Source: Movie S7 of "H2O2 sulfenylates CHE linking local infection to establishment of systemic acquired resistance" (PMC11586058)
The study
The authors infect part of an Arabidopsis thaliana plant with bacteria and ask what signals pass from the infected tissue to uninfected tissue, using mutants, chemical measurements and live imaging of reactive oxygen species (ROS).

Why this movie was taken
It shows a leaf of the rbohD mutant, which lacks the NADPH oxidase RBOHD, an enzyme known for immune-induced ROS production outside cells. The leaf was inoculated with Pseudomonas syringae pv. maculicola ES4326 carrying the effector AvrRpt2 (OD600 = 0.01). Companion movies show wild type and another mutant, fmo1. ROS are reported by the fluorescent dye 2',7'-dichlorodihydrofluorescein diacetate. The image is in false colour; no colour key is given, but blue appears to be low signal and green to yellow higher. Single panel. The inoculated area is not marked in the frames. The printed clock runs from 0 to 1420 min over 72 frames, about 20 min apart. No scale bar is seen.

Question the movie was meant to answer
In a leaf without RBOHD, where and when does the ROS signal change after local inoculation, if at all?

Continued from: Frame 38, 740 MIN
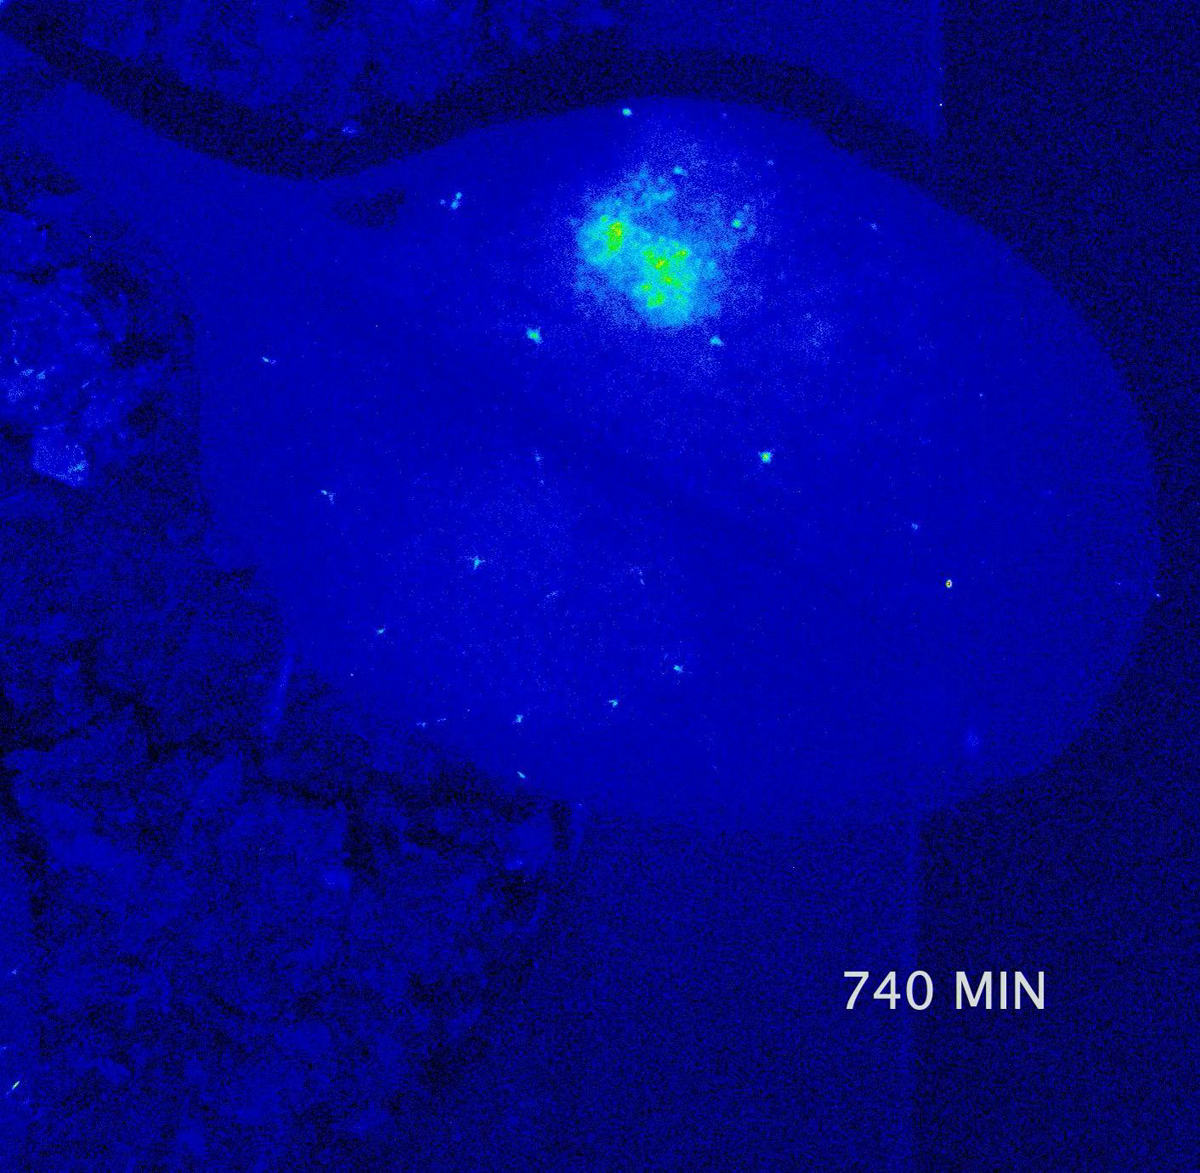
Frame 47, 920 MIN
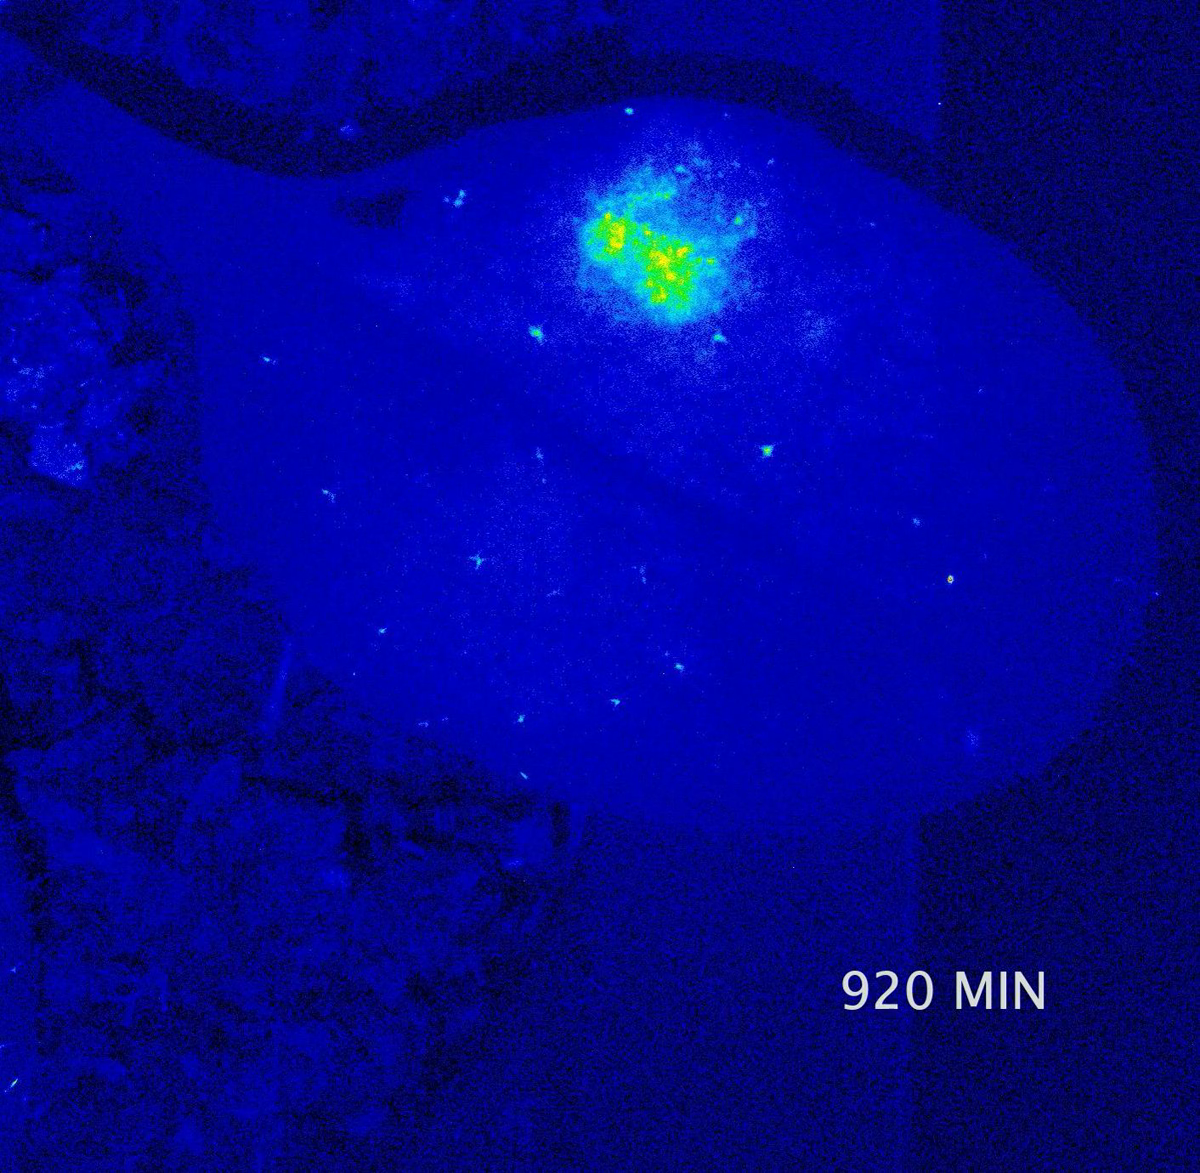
The *rbohD* cells in both lobes of the patch keep becoming more oxidised, in a steady climb rather than a discrete burst. Separate clusters reach the highest dye signal so far, the strongest being evident by about 840 min, and more join them by 920 min. They intensify where they formed earlier, so the same cell groups are probably still producing ROS without RBOHD.

If most of these cells had died and leaked, I would expect the core to dim as the earlier points did. Its continued rise suggests that many still retain dye, or that oxidation outpaces leakage. Autofluorescent phenolics in dying cells could also contribute.

The core brightens far more than its outline expands, but the tissue around it is no longer quite quiet: a very faint haze is building between the patch and the midrib and on the petiole side, while the opposite half-blade stays level. A small outward leak of signal, or late weak responses in infiltrated cells, would both give this, as would light scattered from the bright core. No front leaves the patch, and the midrib and petiole stay quiet.

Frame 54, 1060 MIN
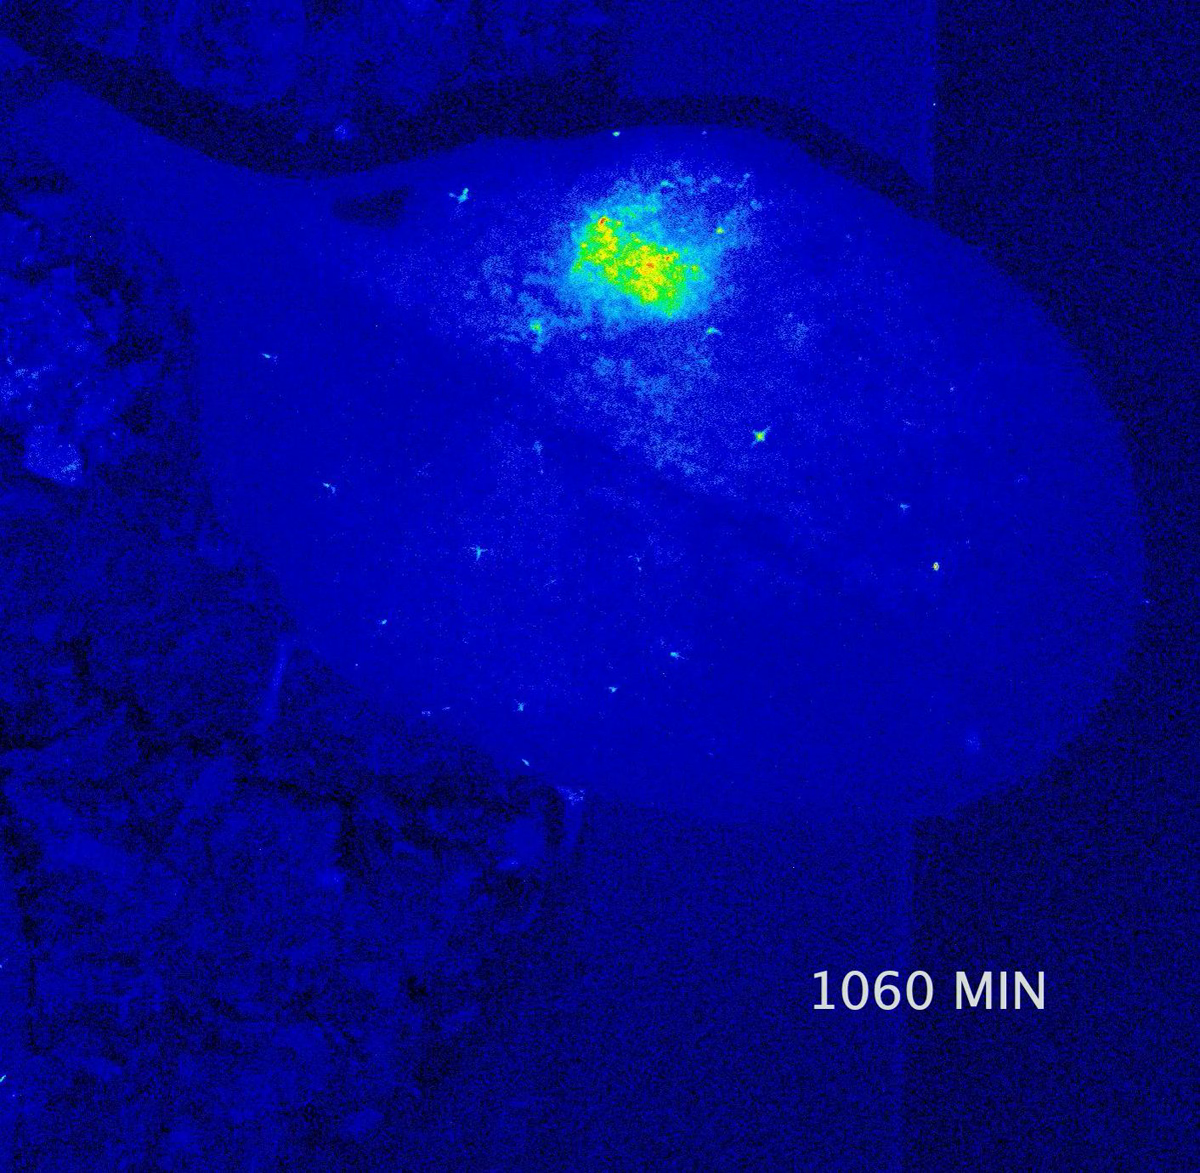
The *rbohD* leaf is now becoming oxidised well beyond the original patch. Mottled dye signal emerges first on the petiole side of the patch, from about 960 to 1000 min, then between the patch and the midrib some 20 to 40 min later, and both strengthen to 1060 min. The core intensifies until about 1040 min, with its clusters merging, and then levels off.

The new signal weakens away from the patch and largely stops at the midrib; the opposite half-blade shows no matching rise. It comes up as a staggered, patchy recruitment of neighbouring areas, with no sharp front. One possibility is that the patch marks only the syringe entry point and infiltrated bacteria occupy more of this half, since a midrib often limits infiltrated fluid. Those cells would then be responding later. Alternatively, a diffusing signal or dying cells could recruit neighbours without RBOHD. Neither midrib nor petiole lights up.

The same half also starts to bend. Its width in view, from margin to the large trichome near the midrib, drops by about a tenth while the opposite half keeps its width. Collapsing tissue could fold it, but an ordinary leaf movement is equally possible.

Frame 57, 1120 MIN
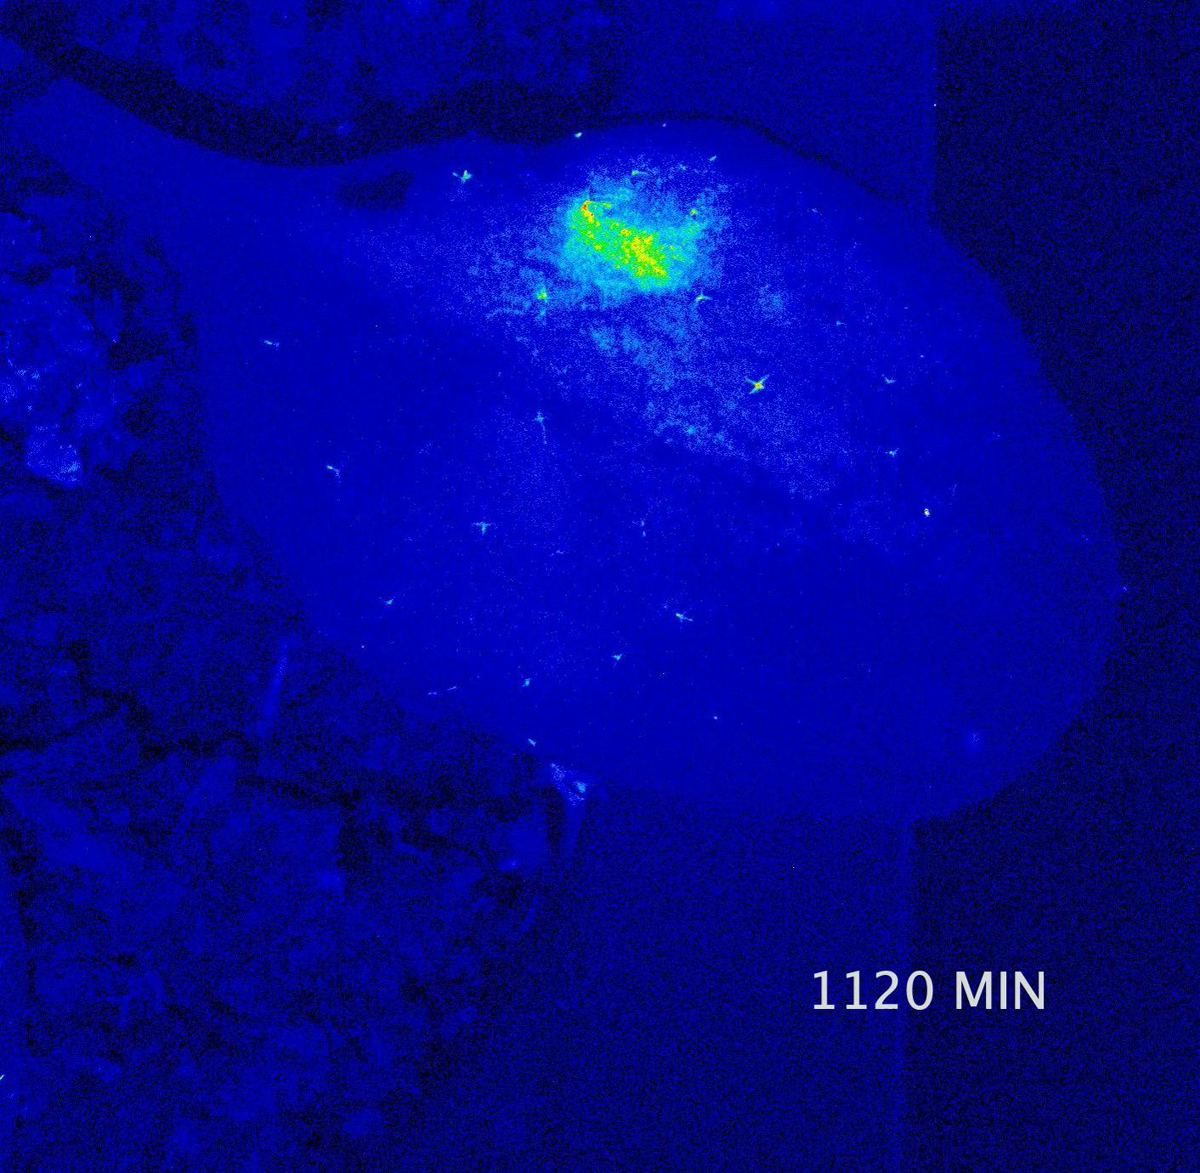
The *rbohD* cells in the inoculated half-blade are still becoming oxidised farther from the patch, while the core has stopped intensifying. Mottled dye signal now passes the large branched trichome near the midrib and continues toward the tip, step by step from about 1080 min. Tissue nearer the patch reaches its highest signal at about 1100 min. This outward order favours recruitment from cell group to cell group somewhat more, although lower bacterial exposure toward the tip, and so later recognition, would give the same order. The midrib still borders the response, with no comparable rise across it or along the petiole.

The inoculated half is bending fast: its width in view shrinks by about another sixth in this hour, while the opposite half does not narrow. Loss of turgor in the responding half would do this, as would a leaf movement. The core's most oxidised area becomes smaller and slightly dimmer over the same minutes. Dying cells leaking dye, falling ROS output or exhausted dye could explain this, but tilt alone would shrink the core in view, so I would not call it a decline yet.

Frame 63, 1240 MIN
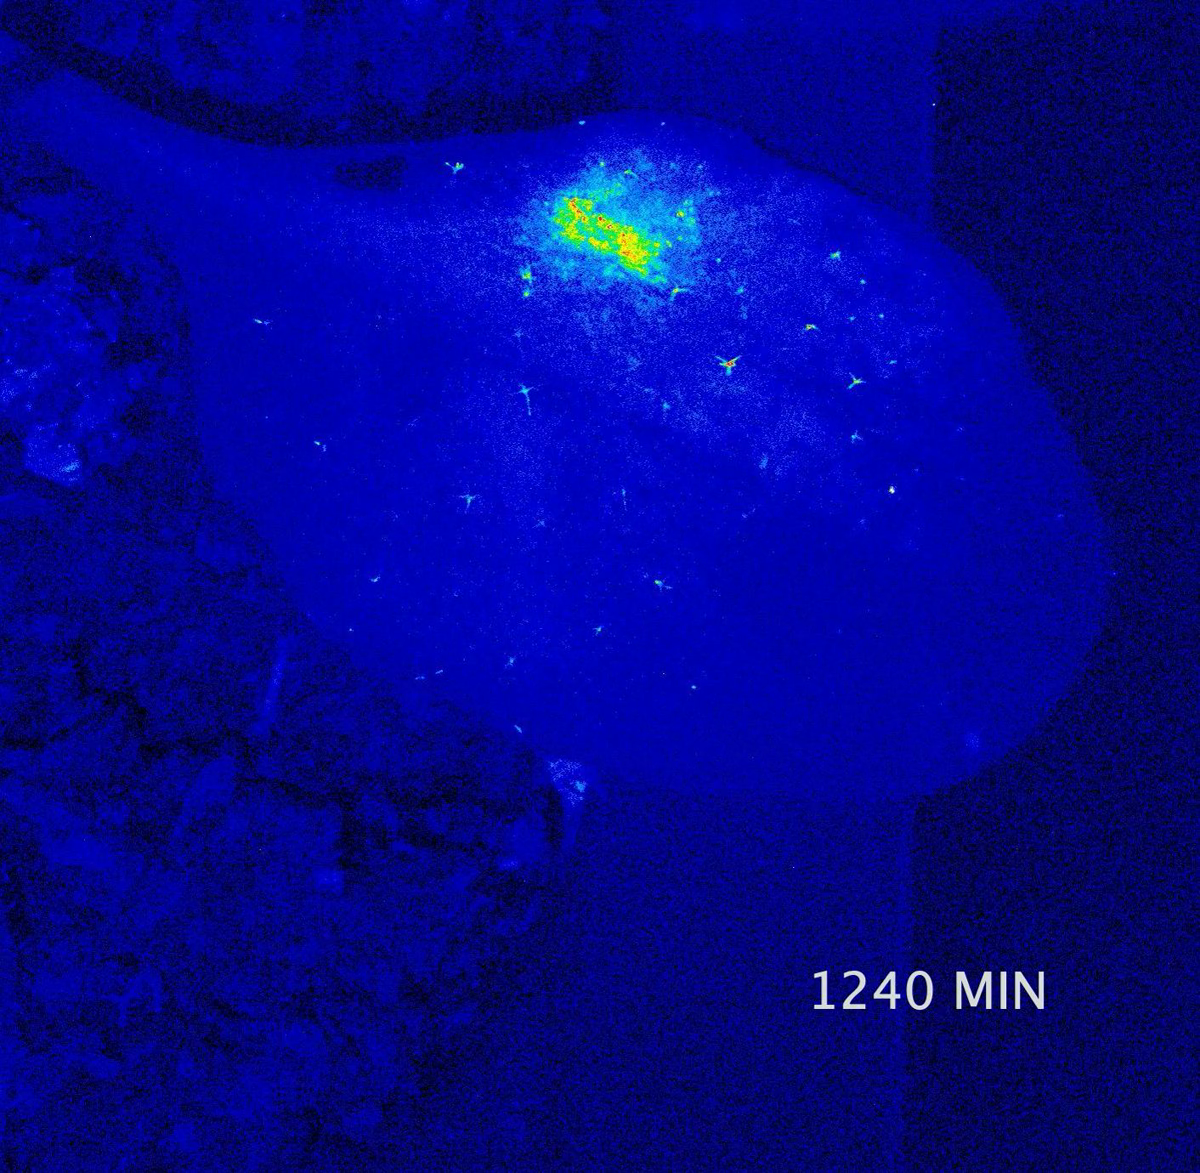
The outer *rbohD* tissue that became oxidised late is now losing its dye signal, while the core intensifies again. Decline starts soon after 1100 min both on the petiole side and between the patch and midrib. Past the large trichome it starts after about 1140 min, and farther toward the tip and margin the signal still rises until about 1180-1200 min. The start of fading thus follows the order of appearance, as if each cell group passes through a transient oxidation. Reduced ROS output with dye loss, or leakage from dying cells, could explain the fall. The blade keeps tilting, but trichomes stay sharp and the core brightens, so movement alone is unlikely.

The core's most oxidised clusters grow, so its dip around 1120-1140 min was not a lasting decline. Cells there probably still produce ROS, although autofluorescent phenolics in dying cells could contribute. Several tip-side trichomes also brighten, perhaps through dye oxidation or their changing angle.

The leaf base and petiole gain a faint, even haze from about 1160 min. It is far weaker than the mottling was and comes as the blade bends, so it could be changed viewing angle as well as slight oxidation. Beyond the midrib, any haze is too faint to call a response.

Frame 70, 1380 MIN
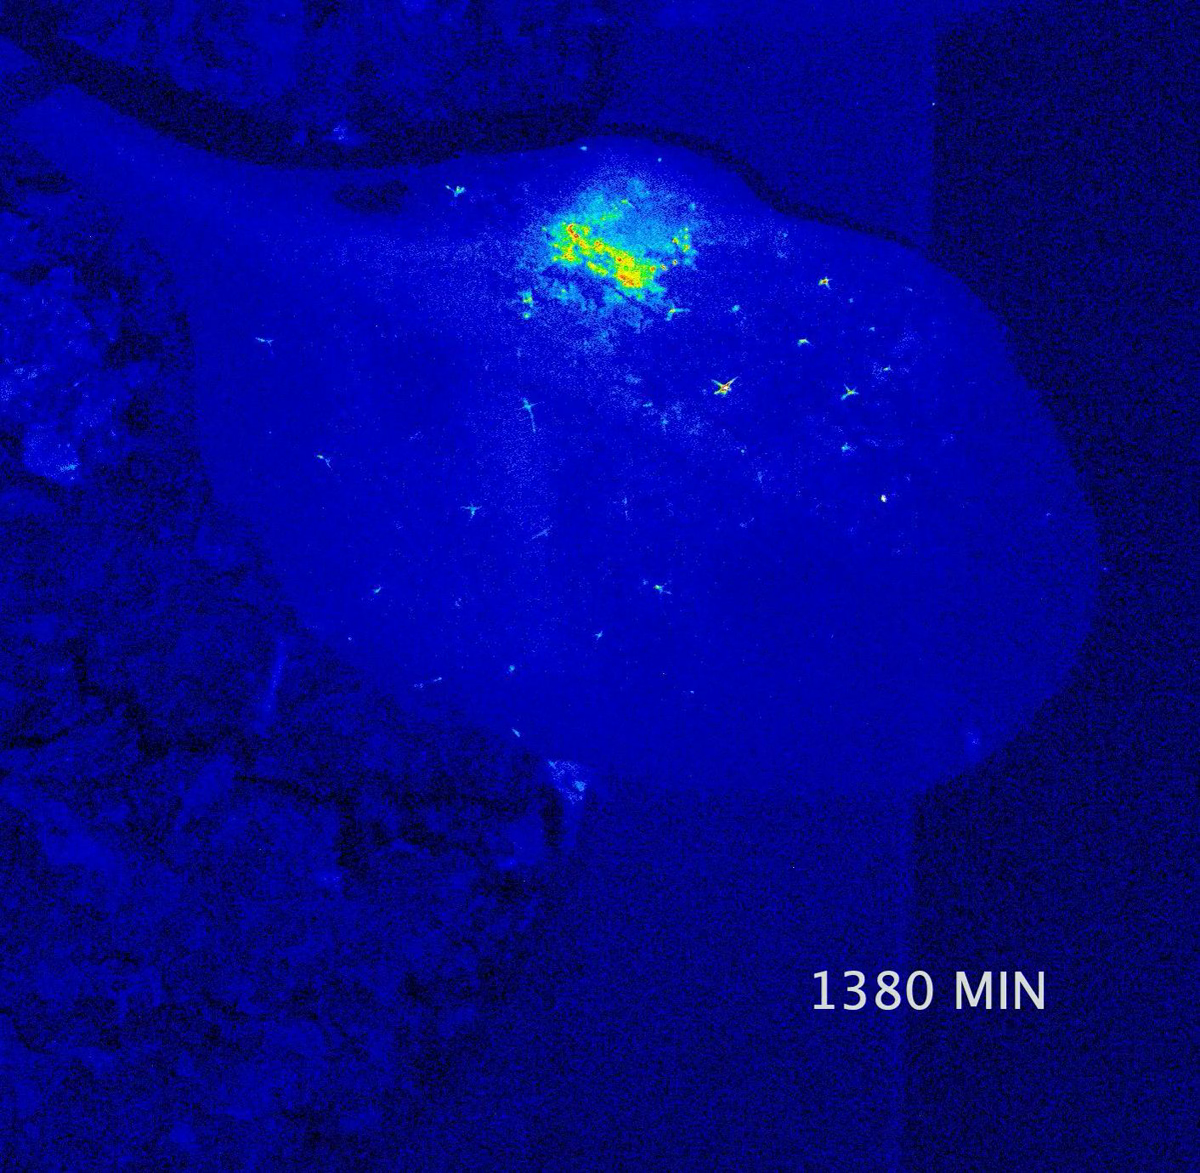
The *rbohD* leaf is returning to a local response: cells in the inoculated-looking patch stay strongly oxidised, while the outer tissue keeps losing dye signal. The mottling fades almost to its earlier level past the large branched trichome, and mainly small flecks remain between the patch and midrib. Tissue on the petiole side keeps more of its signal, as a haze narrowing toward the leaf base. This supports a transient oxidation in most of the late-responding cells, whether ROS output fell or dye leaked away.

The core holds rather than climbs, and its strongest area shrinks slightly by 1380 min. From about 1280 min its midrib-facing side breaks into distinct oxidised cell groups separated by darker gaps, as expected if some cells lose dye or die while neighbours retain it. A short row of sharp, strongly oxidised spots also stands out at the patch's tip-side edge, perhaps single cells or small groups going through what the early spots did. The nearby leaf margin becomes indented on the tip side. Hypersensitive collapse and water loss could pull it inward, but the whole blade is moving, so ordinary curling is equally possible.

A faint, straight haze through mid-blade follows no vein and probably reflects changing leaf angle. The petiole keeps its faint, even haze, with no distinct signal along it or the midrib.

